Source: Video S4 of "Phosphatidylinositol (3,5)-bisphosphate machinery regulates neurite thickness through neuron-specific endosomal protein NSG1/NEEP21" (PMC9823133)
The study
The authors ask what the signalling lipid PtdIns(3,5)P2, made by the kinase PIKfyve, does in neurons, and how it relates to NSG1/NEEP21, a neuron-specific endosomal membrane protein. They use primary mouse neurons and CAD cells, a neuronal line that grows neurites when serum is withdrawn.

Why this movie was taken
To follow NSG1 live while PtdIns(3,5)P2 synthesis is blocked. CAD cells were transfected with mCherry-NSG1, differentiated for 24 h and treated with a PIKfyve inhibitor: 1 µM apilimod if this is S4, 1.6 µM YM201636 if S3. The single channel, shown in grey, is mCherry-NSG1. Confocal imaging, one frame per minute; the printed clock (min:s) runs from 00:00 to 24:00. According to the methods, imaging with inhibitors began 30 min after the drug was added, so 00:00 is not the time of addition. Scale bar 5 µm. No untreated cell is shown.

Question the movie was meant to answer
Does the appearance or distribution of mCherry-NSG1 structures change over time under PIKfyve inhibition, and if so, how?

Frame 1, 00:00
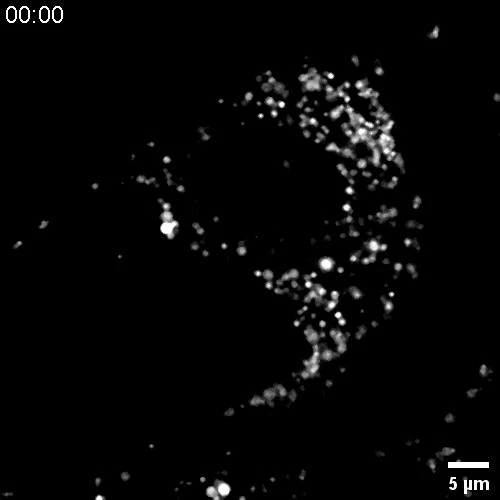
This CAD cell is sorting membrane proteins through its endosomes, and mCherry-NSG1 marks part of that route. NSG1 spans the membrane; in neurons it is known to pass through endosomes that help recycle receptors such as AMPA receptors, and much of it is short-lived, ending in lysosomes. PIKfyve phosphorylates PtdIns3P on endosomes and lysosomes to make PtdIns(3,5)P2, which in other cells supports membrane fission, tubule retrieval and ion flux. Losing this lipid typically makes these organelles swell into vacuoles. The experiment asks whether NSG1 carriers then enlarge, merge, accumulate or relocate.

The cell has already had about 30 min of drug, so this is not an untreated baseline. NSG1 sits in many separate compartments, mostly submicron to about 1 µm, crowding the cytoplasm on one side of a large dark region, probably the nucleus, and thinning out on the other. A few compartments are larger and brighter, up to roughly 2 µm; they could be fused or swollen endosomes, NSG1-rich lysosomes or tight clusters. Nearly all look filled rather than ring-shaped, so NSG1 does not yet outline obvious vacuoles. One small dark gap within the densest cluster could be an unlabelled vacuole or simply space between endosomes. Vacuoles lacking NSG1 would be invisible here.

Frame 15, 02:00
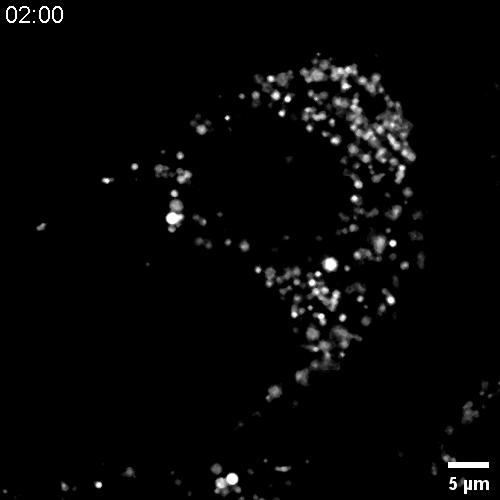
The cell is still moving its NSG1 compartments actively, so at least half an hour of PIKfyve inhibition has not stalled endosome transport. Small compartments in the crowded cytoplasm have rearranged within minutes, while the brightest large body beside the nucleus has barely moved. In what is probably a thin process, a few sparse carriers appear to have advanced toward the cell body, one by up to about 9 µm if the same carrier is followed. That fits microtubule transport, perhaps by dynein, though one image per minute leaves identities uncertain. Meanwhile the tail below the soma has lost much of its NSG1 signal, through transport or movement out of focus.

NSG1 compartments have not clearly enlarged overall. The small dark gap noted earlier has not persisted recognisably; a larger elongated one now lies nearer the cell edge, bordered by separate NSG1 compartments. It could be an unlabelled vacuole, but shifting space between endosomes fits equally well.

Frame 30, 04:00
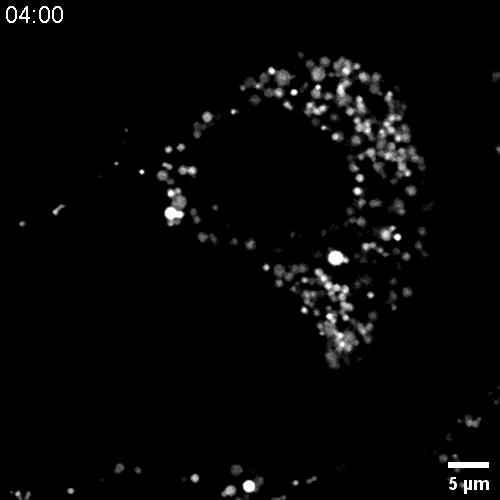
The cell is drawing its NSG1 compartments in from the tail toward the soma. Over two minutes the labelled end of the tail moves inward by roughly 8 µm, and compartments once strung along it now bunch at the base. The step at 03:00 shows a continuous withdrawal, so retrograde transport or retraction of the tail itself explains this better than focus loss. The cell body also shifts about 1 µm the same way, which favours some retraction.

In the opposite thin process, carriers creep inward at about 1.5 µm/min. Dynein in other cells runs near 1 µm/s, so these carriers either pause often or ride in a moving process.

The large bright body beside the nucleus widens from about 1.6 to 1.9 µm, mostly before anything touches it, so it is taking up NSG1, swelling or rising into focus. A small compartment then closes on it and abuts it by 04:00, possibly docking; fusion is not resolved. Many other compartments look rounder and more separate, though still filled, and their typical width has edged from about 0.8 µm at 00:00 to 0.9 µm, a first sign of growth that still needs to hold. The dark gap near the cell edge persists; an unlabelled vacuole and space between endosomes both remain possible.

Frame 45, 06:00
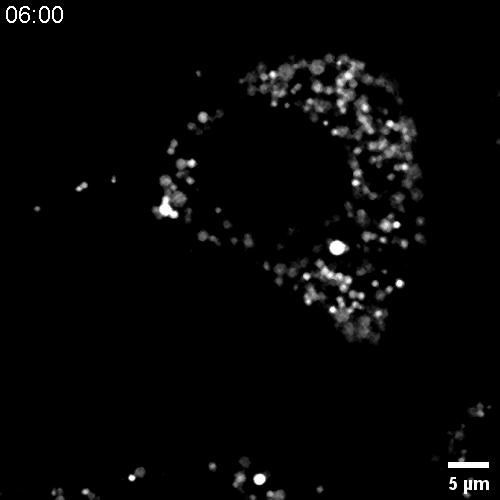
The cell is still pulling its tail in, but more slowly. The end of the NSG1-filled tail moves about 3–4 µm closer to the soma, against roughly 8 µm in the previous interval, and swings sideways as it becomes blunter. Endosomes across the lower soma, including the large bright body, shift about 1 µm the same way. That points to the tail itself retracting and carrying its cargo; whether the drug causes this cannot be judged without an untreated cell.

In the thin process, an elongated or paired carrier moves inward at about 2 µm/min, while the one behind it barely moves for a minute and then advances about 2 µm. Their unequal timing suggests motor-driven runs and pauses, on top of any movement of the process.

The compartment that docked on the large bright body shortens and fades into its side, leaving only a faint shoulder by 06:00. That is a candidate fusion, although slipping behind the body would look the same, and the body stays near 1.9 µm wide. The dark gap near the cell edge stretches at 05:00, and by 06:00 its outer border is thinning and breaking, so space between chains of endosomes now fits better than a vacuole. Compartments again form chains and clusters, but the size gain has held: their typical width is about 0.95 µm, against 0.8 µm at 00:00.

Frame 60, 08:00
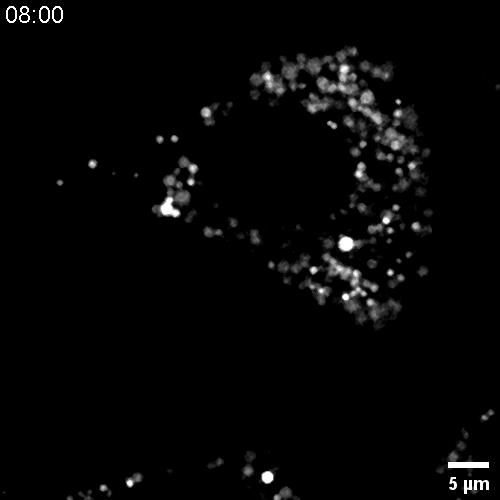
The cell is now retracting its tail only slowly. The labelled end moves roughly 2 µm toward the soma and a similar distance sideways, becoming blunter. The lower soma and large bright body shift about 1 µm the same way, while the bright cluster across the nucleus hardly moves, so this is mostly cell deformation rather than drift.

In the thin process, both carriers first shift sideways and inward together, suggesting the process itself is swinging. The inner one then slows while the outer one keeps advancing, narrowing their gap by about 1.5 µm. The inner carrier, previously two touching spots, now looks like one round compartment: possible fusion, though overlap or rotation would look the same. Conversely, a touching pair beside the nucleus has separated to nearly 2 µm, so at least some contacts remain reversible.

The large body has not visibly grown despite its close neighbours, and its saturated signal would hide added NSG1. Typical compartment width holds near 0.95 µm, so the earlier gain is kept but does not increase here. The dark gap near the cell edge opens to the outside by 07:00 and is gone by 08:00 as its borders rearrange. It never had a continuous NSG1 rim, so it was most likely space between endosomes rather than a vacuole.

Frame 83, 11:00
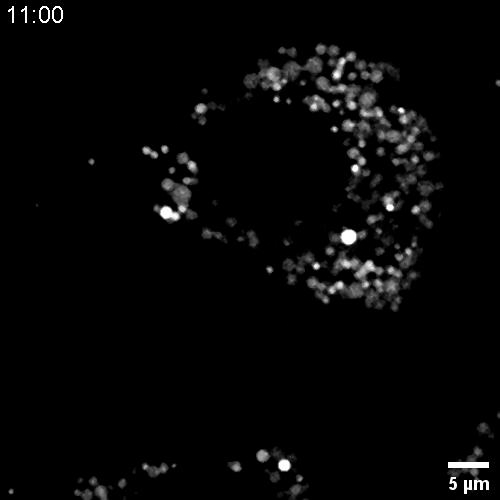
The cell is still delivering NSG1 carriers inward and has resumed pulling in its tail, rounding up the lower soma. The tail barely moves until 09:00, then withdraws roughly 2 µm over the next two minutes. NSG1 compartments spread about 1 µm outward along the broad margin, consistent with the cell changing shape.

In the thin process, the inner carrier advances at about 2–3 µm/min and probably reaches the soma. The outer one trails at 1–2 µm/min, so their gap widens to about 7 µm, reversing the earlier narrowing. Independent motor-driven runs therefore explain the transport better than movement of the process alone.

NSG1 compartments are enlarging slowly but steadily. Their typical width reaches about 1.0 µm, against 0.8 µm at 00:00, and about 15% now exceed 1.3 µm, against 5%. A dim, rounded one on the process side of the nucleus, about 1.5 µm wide at 02:00, is now about 2.2 µm and paler, as expected if similar NSG1 is spread through a larger compartment. A touching pair at the nuclear edge becomes one spot and stays single, so fusion may contribute, though overlap could look the same. The large bright body keeps a dim neighbour against it without absorbing it. A small compartment in the lower soma shows an NSG1 rim at 10:00 but not at 11:00; the rest stay filled.

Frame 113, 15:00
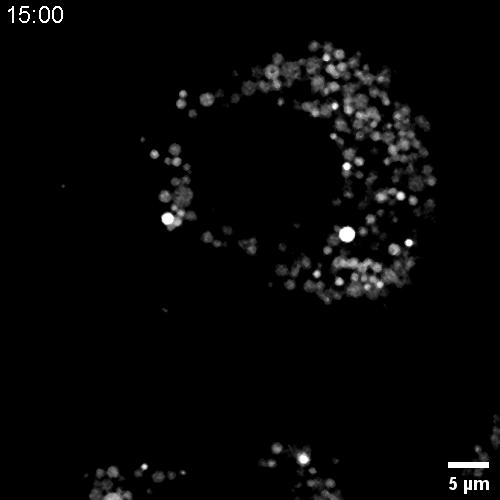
The cell has finished drawing in its tail and keeps delivering cargo to the soma, so PIKfyve inhibition still has not halted transport. By 15:00 the lower soma ends in a blunt, rounded margin packed with NSG1 compartments. The outer carrier in the thin process travels about 7 µm inward and nears the perinuclear group. It creeps at first, covers about 2–3 µm/min between 12:00 and 14:00, then slows, again suggesting motor-driven runs and pauses.

One compartment at the upper nuclear edge, on the process side, appears to swell within the last minute, from about 1.2 to 1.6 µm, and dims by about a third. Its summed signal stays roughly the same, so NSG1 spreading through a larger compartment fits, as would fusion with a dim neighbour or a focus change. The dim compartment lower on that side is already near 2.3 µm. Across the cell, typical width is about 1.0 µm and 17% of compartments exceed 1.3 µm, so growth is gradual and general rather than confined to these two. A compartment in the upper cluster now has a slightly dim centre, a first hint of a rim that needs to persist. Most others are rounded but filled, and the large bright body keeps its width, so swelling is under way without obvious NSG1-rimmed vacuoles.

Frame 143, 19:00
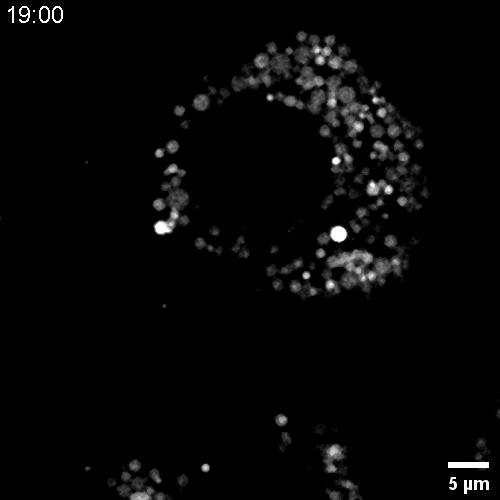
The cell has settled into a more rounded shape, and its NSG1 endosomes now mostly crowd, touch and separate locally. The upper group shifts 1–2 µm while the large bright body moves about 1 µm. Neighbouring cells move the opposite way, so this is not simply drift.

In the lower soma, separate compartments draw together into a nearly continuous arch around a dark gap, recognisable from 17:00 to 19:00. Tight clustering, tethering or partial fusion could produce this, and the gap need not be a vacuole. Near the process, small carriers approach the enlarged nuclear-edge compartment by 16:00 and then move away, so contact does not commit them to fuse.

That compartment has gone on widening, from about 1.6 to 1.9 µm, and stays dim, which supports real enlargement over a focus change. Its larger neighbour on the process side is now about 2.5 µm and mottled. Elsewhere the typical compartment reaches about 1.07 µm, roughly a third wider than at 00:00, and about one in five exceeds 1.3 µm, so swelling is slow but widespread. Its edges remain crisp in small compartments, which argues against defocus as the main cause. The dim centre noted at 15:00 has not persisted, so it was not a lasting rim, and the large bright body has not grown.

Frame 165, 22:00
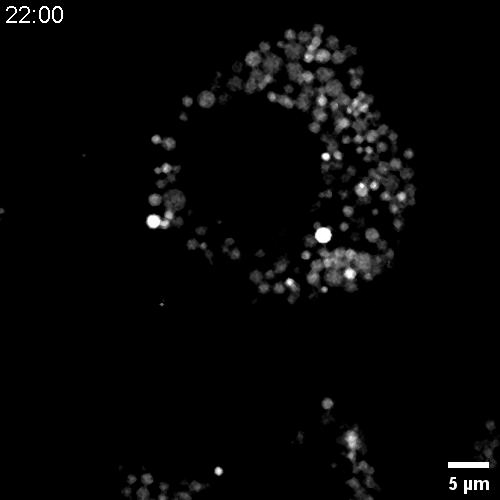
The cell is still reshuffling its NSG1 endosomes, and clusters formed minutes ago come apart again. The arch in the lower soma loses its central gap by about 21:00 and becomes a pack of rounded compartments. This favours reversible clustering over fusion, and makes a stable vacuole in that gap unlikely.

A bright, irregular body between the nucleus and the broad margin rounds up to nearly 2 µm by 21:00. It carries a brighter spot on one side from 19:00 through 22:00, most distinct at the end. A small endosome docked or overlapping fits this; fusion with slow mixing would also be possible. Its close neighbour stays separate.

The two process-side compartments hold at about 1.9 and 2.5 µm, both dim, rounded and without a clear NSG1 rim. Typical width barely changes, near 1.1 µm, but the large tail of the population grows: almost 30% of compartments now exceed 1.3 µm, against about 20% at 19:00. Enlargement is therefore widespread, although the large bright body has not joined in. The broad margin and that body shift 1–2 µm toward the nucleus while neighbouring cells move the opposite way, consistent with continued reshaping.

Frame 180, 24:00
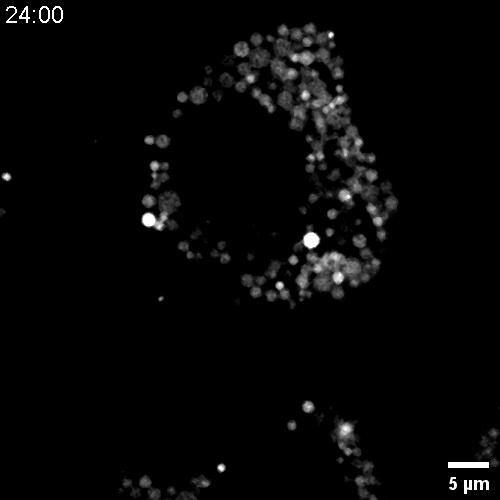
The cell is pulling in its broad margin, packing its NSG1 endosomes against the nucleus. That margin moves inward by about 2–4 µm, at a similar pace in both minutes, and clusters along its upper stretch compress and stretch into short chains. The far nuclear side moves under 1 µm, so this is mainly contraction. A small bright carrier leaves the nuclear edge and a similar one appears at the upper tip, but linking them across one minute is only a guess. Another bright carrier appears in line with the thin process, far from the soma, so that process may still be bringing in cargo.

The rounded body between nucleus and margin keeps its bright spot, which shifts around its edge without spreading. This weakens fusion with mixing and favours a docked or overlapping endosome.

The enlarged compartments persist at about 2–2.5 µm, including several dim ones in the upper group. Overall, typical NSG1 compartments have widened from about 0.8 to 1.1 µm since 00:00, and those above 1.6 µm from 2 to 16, while total NSG1 signal is nearly unchanged. So NSG1 stays on mobile, mostly filled endosomes that have swollen or merged across the cell, without clear NSG1-rimmed vacuoles. This cell alone has no untreated state, so it cannot assign the cause.

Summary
NSG1 travels on mobile endosomes, which meet, separate and change size as membrane is added and removed. PIKfyve makes the PtdIns(3,5)P2 that in other cells helps these organelles divide and control their volume. At 00:00, already about 30 min into inhibition, this CAD cell holds mostly submicron NSG1 compartments, typically 0.8 µm wide, reaching into a tail. They enlarge steadily from then on: about 0.95 µm by 06:00, 1.0 µm by 11:00 and 1.1 µm by 24:00. Those wider than 1.3 µm go from 5% to 27%, with a few near 2.5 µm. The tail withdraws quickly until about 06:00 and is absorbed by 11:00–15:00. Carriers in the thin process move inward in uneven runs, mostly at 1–3 µm/min, through 15:00. Local clusters form and dissolve, including the lower arch at 17:00–21:00. Between 22:00 and 24:00 the broad margin contracts toward the nucleus.

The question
Yes: mCherry-NSG1 compartments become larger, rounder and dimmer under the inhibitor, throughout the cell. Median width rises by about a third while total NSG1 signal ends within 2% of its start, so similar protein is spread over bigger compartments. Small compartments keep crisp edges, so defocus does not explain this. They remain mostly filled, some mottled, without large NSG1-rimmed vacuoles. Their distribution also changes, leaving the tail and packing around the nucleus, but cell retraction explains much of that. Transport continues. The movie alone lacks a control, but the paper's other movies supply comparisons: compartments hold their size over 5 min in an untreated cell (about 0.66 µm) and a DMSO cell (0.83 µm), grow from about 0.68 to 0.82 µm over 21 min with YM201636, and are already 1.2–1.4 µm in another apilimod movie. These are single fields of different cells and the controls are short, so PIKfyve inhibition is the likely, not proven, cause. Fewer separate compartments are resolved at the end (about 146 against 186), which fits net fusion, but crowding also hides some. In other cells PIKfyve loss enlarges lysosomes while reducing their number (PMC8610251), and osmotic influx of salt and water has been implicated in swelling (PMC10803372); this movie does not separate them.

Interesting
1. Enlarged compartments stay filled or mottled. NSG1 may sit on intralumenal membrane, as neurons show it inside ring-shaped lysosomes (PMC5585371), or mCherry may be cut free and persist, as happens with another lysosomal fusion protein (PMC3931630). Confidence is moderate for the appearance, low for the cause. Super-resolution or electron microscopy, plus blots for cleaved mCherry, would test this.

2. Swelling is uneven: the large bright body beside the nucleus widens or comes into focus from about 1.4 to 1.9 µm by 04:00, then stays there while dimmer compartments grow. It may be a mature lysosome or dense aggregate with a different membrane supply or ion flux. Confidence is moderate, since saturation hides its interior. EEA1, Rab7, LAMP1 and pH markers, tracked with size, would identify the classes.

3. The tail retracts while the process still carries cargo inward. A process in the YM201636 movie also loses much of its NSG1, whereas neurites in the DMSO cell persist for its 5 min. PIKfyve loss might impair the membrane recycling that sustains neurites, but hippocampal neurons given YM201636 kept normal neurite length for up to 4 h (PMC3609765), and spontaneous remodelling or phototoxicity fits equally well. Confidence is high for retraction, very low for a drug effect. Longer vehicle controls, washout, an inhibitor-resistant PIKfyve and a membrane marker would separate these.

